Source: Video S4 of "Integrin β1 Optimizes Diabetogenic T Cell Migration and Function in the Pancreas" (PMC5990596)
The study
The authors use intra-vital 2-photon microscopy in a mouse model of autoimmune diabetes to examine how effector T cells that recognise a beta-cell antigen move in the pancreas, and what influences that movement.

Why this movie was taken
It is part of the description of T cells and extracellular matrix (ECM) in the exocrine tissue. A sub-lethally irradiated InsHA-mCherry mouse (beta cells express the antigen HA and mCherry) received HA-specific T cells and was imaged alive, anaesthetised, at day 8 after transfer, with the pancreas exteriorised. Green: Clone 4-GFP CD8+ T cells. Blue: HNT-CFP CD4+ T cells. White: second harmonic generation (SHG) signal from ECM fibers, a label-free signal. No mCherry channel is listed for this movie. Single panel, 100 µm Z-projection, field 620 × 620 µm. The printed clock runs from 0 to 4.5 min over 10 frames, about 30 s apart. Movies in this study were stabilised after acquisition.

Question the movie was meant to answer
How are ECM fibers arranged in the exocrine tissue, and how are T cells positioned and moving relative to them?

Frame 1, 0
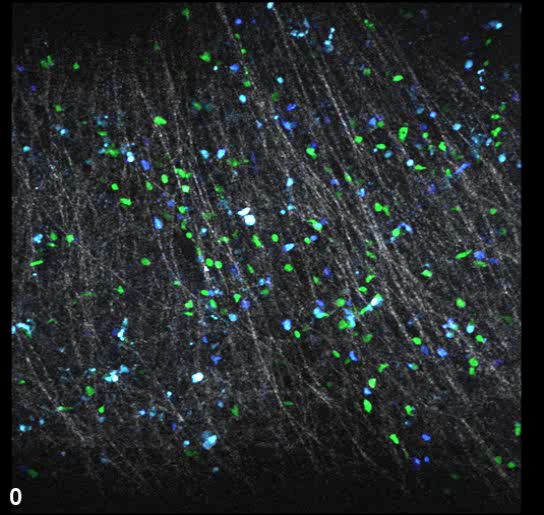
This is exocrine pancreas under autoimmune attack: enzyme-secreting acini, unlabelled here, held in a connective-tissue scaffold and invaded by effector T cells. SHG arises from ordered fibrillar collagen, so the acini and other matrix components such as laminin stay dark. Clone 4 CD8+ and HNT CD4+ cells both recognise HA, which only the beta cells make. In the exocrine tissue they therefore lack their direct target, although antigen-presenting cells could carry HA there. T cells generally crawl by actin-driven protrusion and rear contraction, and in other tissues collagen can guide them, either through adhesion or by shaping the paths of least resistance. The movie tests whether that happens here.

By day 8 both populations have infiltrated heavily, with CD8+ and CD4+ cells intermingled and scattered rather than packed into one mass. The collagen forms long, roughly parallel strands, some bundled, with finer fibers crossing between them. Many T cells lie beside or between strands, and their mix of rounded, elongated and irregular shapes suggests that some are migrating. Pale, granular clusters may be autofluorescent phagocytes or overlapping cells. Because 100 µm of depth is projected, apparent contact with a fiber or another cell is unproven, and one frame cannot show movement or guidance.

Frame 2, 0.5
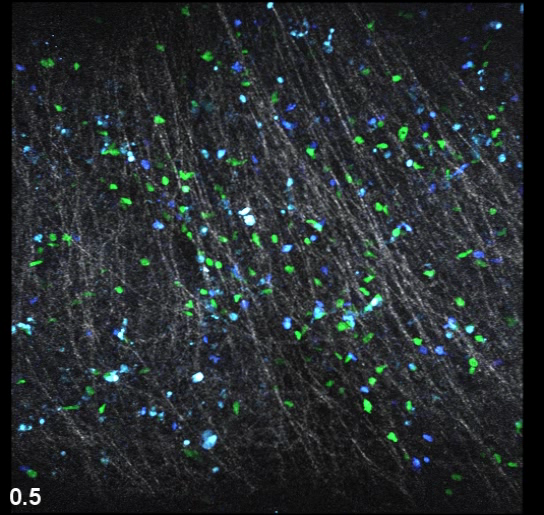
The infiltrate already splits into a majority of T cells that reshape in place and a minority that crawl. The median CD8+ or CD4+ cell moves little more than 1 µm in 30 s, but roughly one in five moves over 3 µm, the pace of real crawling. In this model, exocrine CD8+ and CD4+ cells have been reported to average 7 and 5 µm/min, with about half of their time arrested [PMC5778106], so a mix of moving and resting cells is expected.

In the lower left, a thin rod-shaped CD8+ cell lengthens to about 20 µm and its centre advances about 8 µm, away from a pale body on a collagen strand and oblique to that strand. Actin-driven protrusion at its leading end probably does this, and it shows that a nearby fiber does not always set a cell's axis. Toward the lower right, one CD8+ cell steps about 5 µm, and two other CD8+ cells close the gap between them from about 23 to 17 µm.

The main collagen strands keep their layout. Some finer fibers and a few T cells newly appear on the left, probably through a small shift in depth, so those cells need not have migrated in. The pale, granular clusters stay put, which fits resident phagocytes but does not prove it.

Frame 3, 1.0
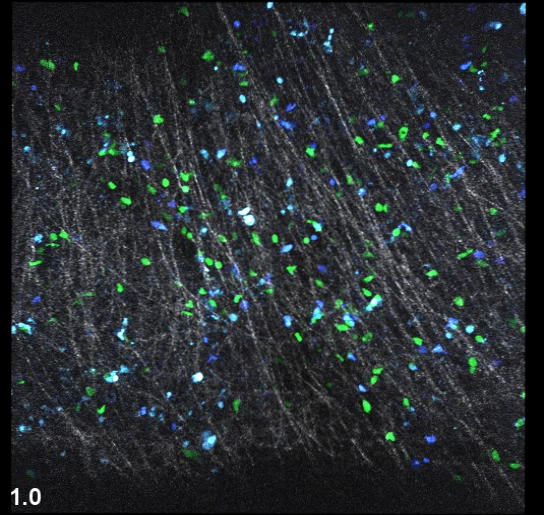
Crawling continues in the motile minority while most T cells only reshape. Toward the lower right, the CD8+ cell that stepped earlier moves another 5 µm or so, now nearly parallel to the local collagen strands. Its two CD8+ neighbours, which were closing in, meet end to end and touch or overlap in projection. Two cells crawling toward one spot would fit a shared cue, chance, or crossing at different depths.

Other cells change form with little travel. Just below the central T-cell cluster, an irregular CD8+ cell compacts into a short rod. A CD4+ cell lying among the strands spreads into a triangle and another, farther from the bundle, becomes lobed. In the left half a CD4+ signal stretches obliquely to about 25 µm, long for one T cell. Cortical actin is probably being remodelled, as in T cells that probe their surroundings or turn.

The thin CD8+ rod in the lower left dims along its length, leaving a faint remnant at its leading tip, as if the rear were being drawn forward, though loss of depth could look the same.

The mixed CD8+/CD4+ group beside the central bundle persists, which would fit retention by local cues or antigen-presenting cells, though overlap in depth could also explain it. The collagen strands keep their layout and strength, including near the lower margin.

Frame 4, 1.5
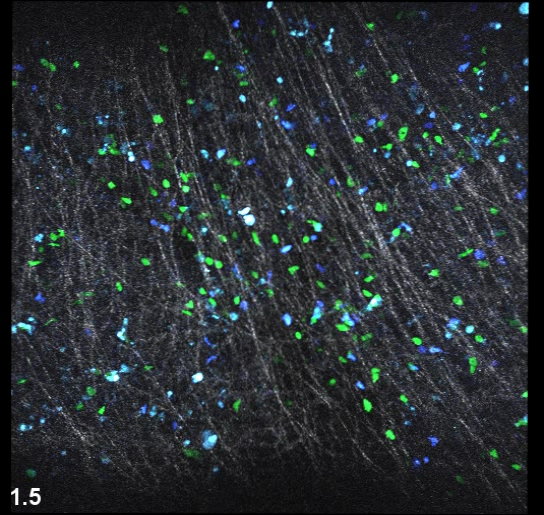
One crawling cycle seems to finish: in the lower left, the CD8+ cell that formed a long thin rod now reappears as a compact body at the place its leading tip had reached. Protrusion of the front followed by actomyosin contraction of the rear would produce this sequence, carrying the cell obliquely away from the collagen strand. Among the right-hand strands, a rod-shaped CD8+ cell lying across the fiber direction likewise shortens into a thick body with a short tail, advancing about 4 µm toward the thick end.

Toward the lower right, the motile CD8+ cell takes a third step of about 5 µm, again nearly parallel to the strands, so fiber-parallel crawling and oblique crawling occur side by side. The two CD8+ cells that met beside it now overlap as one bilobed body.

The CD4+ triangle among the strands flattens and its tip reaches a neighbouring CD4+ cell. In the left half, the stretched CD4+ signal becomes a dumbbell about 30 µm long, more like two cells sliding apart than one elongated cell. The short CD8+ rod below the central cluster rounds up.

A CD8+ cell beside a curved CD4+ cell and a two-lobed CD8+ cell nearby hold both place and shape. Stable contact could retain the first, though true contact is unproven. The main collagen strands keep their course.

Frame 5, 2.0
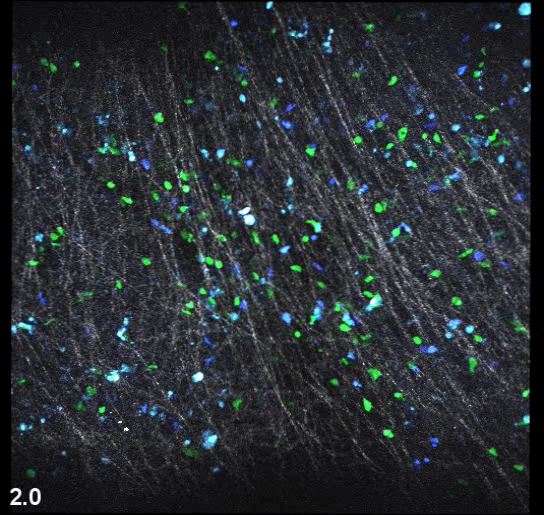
The motile minority keeps crawling beside nearly stationary neighbours. Toward the lower right, the CD8+ cell that has stepped in every interval makes its longest move, about 8 µm, trailing a short tail. The overlapping CD8+ pair and an oval CD8+ cell nearest to it move only 1-2 µm, so residual tissue drift is not the cause. This run is about 13° from the local collagen axis, as were the two before it to within a similar angle. Four steps with the last three roughly along the strands look like directed crawling, although the fibers could guide the cell by adhesion or just by leaving open lanes.

In the left half, another CD8+ cell also continues its slow run parallel to the strands, about 5 µm here. Others differ: in the upper right, a CD8+ cell elongates and shifts across the fiber axis, and one among the right-hand strands loses its short tail with only about 2 µm of travel, adding support for rear retraction. Actin protrusion and actomyosin contraction probably drive these changes.

The CD8+ cell against the curved CD4+ cell stays in place for another 30 s, still compatible with contact-dependent retention. The main collagen strands are unchanged, so T cells crawl without visible matrix rearrangement.

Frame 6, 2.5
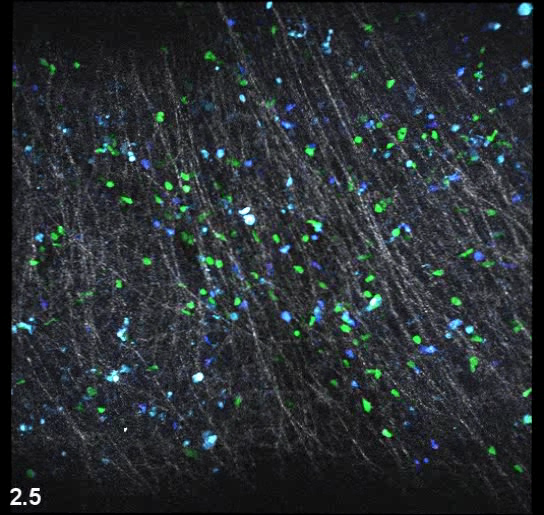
Crawling stays uneven, with several CD8+ runs continuing while most neighbours reshape in place. Three of these runs keep to the collagen axis: the lower-right cell, one in the left half and one in the upper right each advance about 4-5 µm within about 13° of the local strands, the last going from triangular to compact while the CD8+ cell beside it hardly moves. The first and last head one way along the strands and the left-half cell the opposite way, so tissue drift cannot explain them, and the fibers would offer an axis rather than a direction. Not all cells follow it: a second CD8+ cell in the upper right shortens from a rod to a rounder body and moves about 6 µm across the strands. Rear contraction probably contributes to the shortening.

The CD8+ cell beside the curved CD4+ cell stays put, compatible with adhesion or confinement. Farther left, the CD4+ dumbbell resolves into two rounded bodies about 19 µm apart. Neighbouring cells separating is likelier than a division, since the two together cover clearly more area than the single body did at the start and no rounding up came first, but division is not excluded. The main collagen strands keep their layout.

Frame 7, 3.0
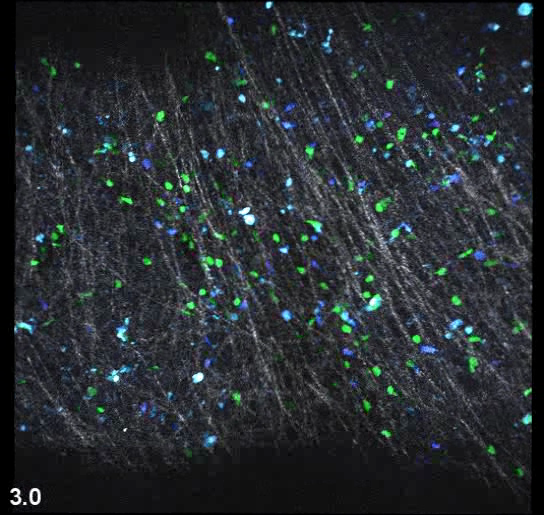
One CD8+ cell toward the lower right keeps crawling while its surroundings mostly stay still. Previously a smooth oval, it becomes wedge-shaped with a short trailing tail and advances nearly 6 µm, its sixth step in a row. Its heading remains within about 20° of the local strands. The wedge-and-tail form fits front-rear polarisation, with actin pushing at the broad end and actomyosin pulling in the rear.

The neighbouring CD8+ body, which formed where two cells met by clock 1.0, loses its side arm and compacts, its centre shifting about 3 µm away from that arm. Rear contraction could retract an arm, but the arm may equally be part of the second cell, now hidden or out of the sampled depth, because the combined signal has shrunk toward the size of a single cell.

The left-half CD8+ cell also advances about 4 µm roughly along the strands, whereas the upper-right cell that had followed them turns off obliquely. The CD8+ cell beside the curved CD4+ cell stays in place and shape, compatible with adhesion or confinement.

Collagen and T cells dim together along the lower margin, pointing to shifted sampling rather than matrix loss or emigration. Elsewhere the main strands persist.

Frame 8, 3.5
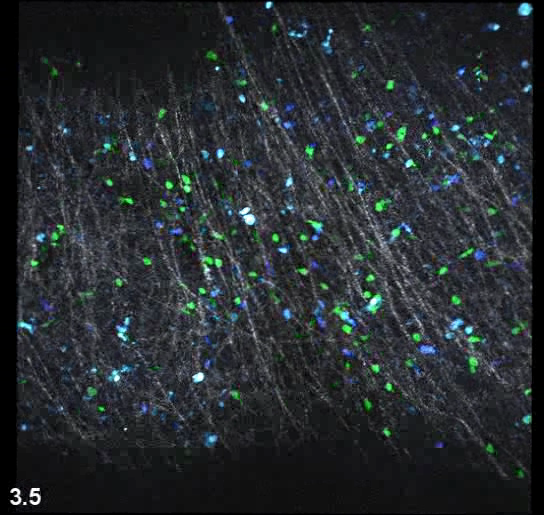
The persistent CD8+ cell toward the lower right takes its seventh consecutive step. It loses its short tail, rounds up and advances about 4 µm, as expected when actomyosin contraction draws in the rear after front-rear polarisation. Its course again runs roughly along the local strands, as in all but its first step, so in this cell alignment with the fibers is sustained rather than incidental. The neighbouring CD8+ cell moves about 3 µm more steeply across the strands, while an oval CD8+ cell close by hardly moves.

In the left half, one of the two separated CD4+ cells stretches into a short rod across the fiber axis, its centre moving about 5 µm while the CD4+ cell beside it stays within about 1 µm. Actin protrusion probably drives this stretching, and its heading shows that CD4+ cells can advance across strands. Nearby CD8+ cells, including two close pairs, hold position, and the CD8+ cell beside the curved CD4+ cell also remains.

In the upper left and along the lower margin, collagen weakens and CD8+ signals shrink together, so shifted depth is likelier than matrix loss or cell contraction.

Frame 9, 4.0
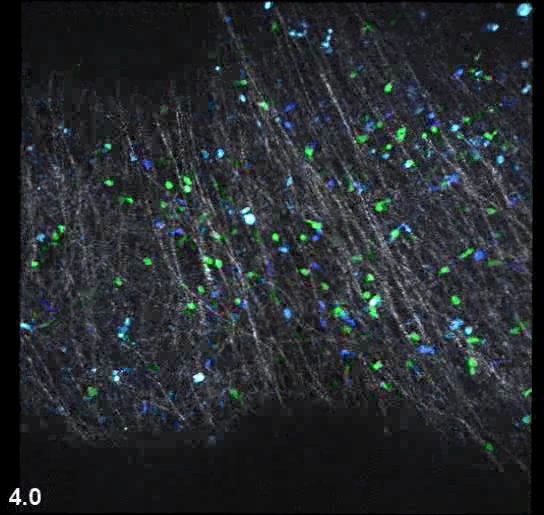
The lower-right CD8+ cell holds its course even as it changes shape. Its body broadens obliquely, yet its centre advances another 4 µm or so along the strand direction, so its axis of shape and its direction of travel differ here. Over 4 min it has covered nearly 40 µm, about 10 µm/min. The CD8+ cell beside it becomes irregular and shifts about 3 µm on a steeper heading. New actin protrusions could explain the broadening, but both cells lie near the fading tissue margin, where partial loss from the sampled depth could reshape them. Two CD8+ cells beside the central bundle stay within 1-2 µm, arguing against drift.

In the upper right, a blocky CD8+ cell narrows to a teardrop and moves about 4 µm across the strands, continuing its cross-fiber course. The CD8+ cell with the curved CD4+ cell and a close CD8+ pair farther left hold position, compatible with retention. The left-half CD8+ cell that had been following the strands nearly stops, so runs and pauses alternate in the same cell.

T cells and collagen disappear together at the upper-left and lower margins, again favouring shifted sampling over emigration or matrix breakdown. The central strands keep their layout.

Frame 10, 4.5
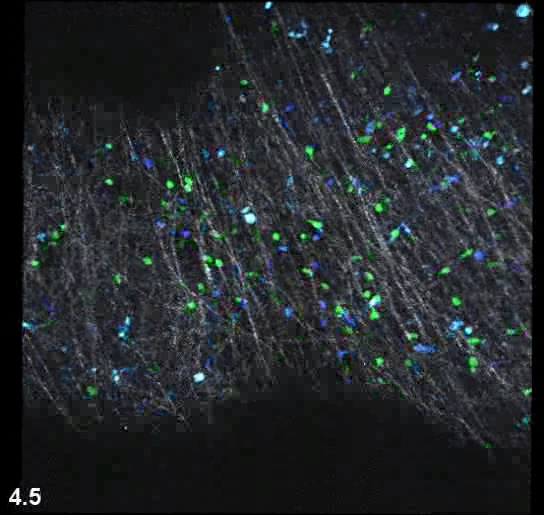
A CD4+ cell in the left half takes one of the clearest steps of the movie, about 8 µm across the local collagen axis, changing from a short rod to a compact body. The CD4+ cell beside it stays fixed, so drift cannot explain the step. It is probably the cell that stretched across the fibers at clock 3.5, and protrusion followed by actomyosin-driven rear retraction would fit that sequence, moving it through gaps rather than along strands.

Most neighbours stay put, including the close CD8+ pair nearby and the CD8+ cell with the curved CD4+ cell, still compatible with retention. Right of the central bundle, an irregular CD8+ cell rounds up with little travel. Along the lower margin, the persistent CD8+ crawler fades out with the collagen, again favouring shifted sampling over emigration.

Taken over 4.5 min, the central parallel strands persist and the two T cell types differ. About 30 CD8+ cells moved more than 8 µm, and 17-19 of them ended within 30° of the local strands, where chance would put about a third. Displaced CD4+ cells showed no such preference. CD8+ crawling is therefore biased along the fibers here, with clear exceptions, but a short projected movie cannot tell adhesion to collagen from movement in the spaces between strands.

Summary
HA-specific CD8+ and CD4+ effector T cells occupy exocrine tissue threaded by fibrillar collagen, although their antigen is made by beta cells. Inflammatory cues or antigen-presenting cells could keep them there; in this model, CD4+ arrest in exocrine tissue depends on MHC class II [PMC5778106]. Crawling probably uses actin protrusion and rear contraction, inferred from shape: one CD8+ cell stretched into a rod by 0.5, faded along its length and was a compact body at its former tip by 1.5.

Two behaviours coexist from the first interval. Over the first 3 min, about a third of followed cells moved more than 8 µm, while 40-50% stayed within 4 µm. The clearest crawler, a CD8+ cell toward the lower right, stepped in every interval from 0 to 4.0 and covered nearly 40 µm. Several other CD8+ cells covered 20-30 µm. A CD4+ cell that separated from a neighbour by 2.5 shifted about 15-20 µm by 4.5. The CD8+ cell beside the curved CD4+ cell stayed put. The main strands kept their layout; from 3.0 the joint loss of cells and collagen at the margins reflects lost sampling.

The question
Largely answered for arrangement, partly for movement. Fibers form long strands, roughly parallel locally and bundled in places, with finer fibers crossing between them, from 0 to 4.5. T cells lie beside and between strands, but projecting 100 µm of depth leaves contact unproven. Displaced CD8+ cells favour the fiber axis: 17-19 of about 30 that moved more than 8 µm ended within 30° of the local strands, against about a third by chance, travelling both ways along them. Displaced CD4+ cells showed no preference (about 5-8 of 25). Strict fiber-following is excluded by cells that crossed the strands, such as an upper-right CD8+ cell and the left-half CD4+ cell. The CD8+ bias fits contact guidance or open lanes between strands. Because collagen SHG shows only the skeleton of the matrix [PMC5063845], fibronectin or laminin could be the real substrate, and one short projected movie cannot decide.

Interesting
1. CD8+ cells align with the strands more than CD4+ cells do. CD4+ cells may be held or turned more often by antigen-presenting cells, or use different adhesion. Confidence is moderate for CD8+ alignment and low for the difference between types. Test with 3D tracks in more fields, and with integrin or MHC class II blockade.

2. Some T cells meet or stay together. Two CD8+ cells toward the lower right close from about 23 µm apart at 0 to touching by 1.0, then become one body by 3.0. Two CD4+ cells among the right-hand strands join between 1.0 and 2.5, and the CD8+ cell and curved CD4+ cell remain paired throughout. This could mean adhesion, a shared antigen-presenting cell, or overlap in depth. Confidence in association is moderate, in contact low. Test with 3D stacks, labelled CD11c+ cells and MHC blockade.

3. Pale bodies, some clustered or branched, stay fixed while T cells move nearby. They could be autofluorescent phagocytes that present antigen. Persistence is clear, identity uncertain. Test with a macrophage reporter, spectral imaging and T cell calcium or NFAT reporters.

4. Some strands run for hundreds of micrometers without outlining acini. They may belong to capsule or septa rather than periacinar matrix, so T cells could lie in a different layer. Confidence is low to moderate. Test with depth-resolved SHG and acinar and laminin labels.

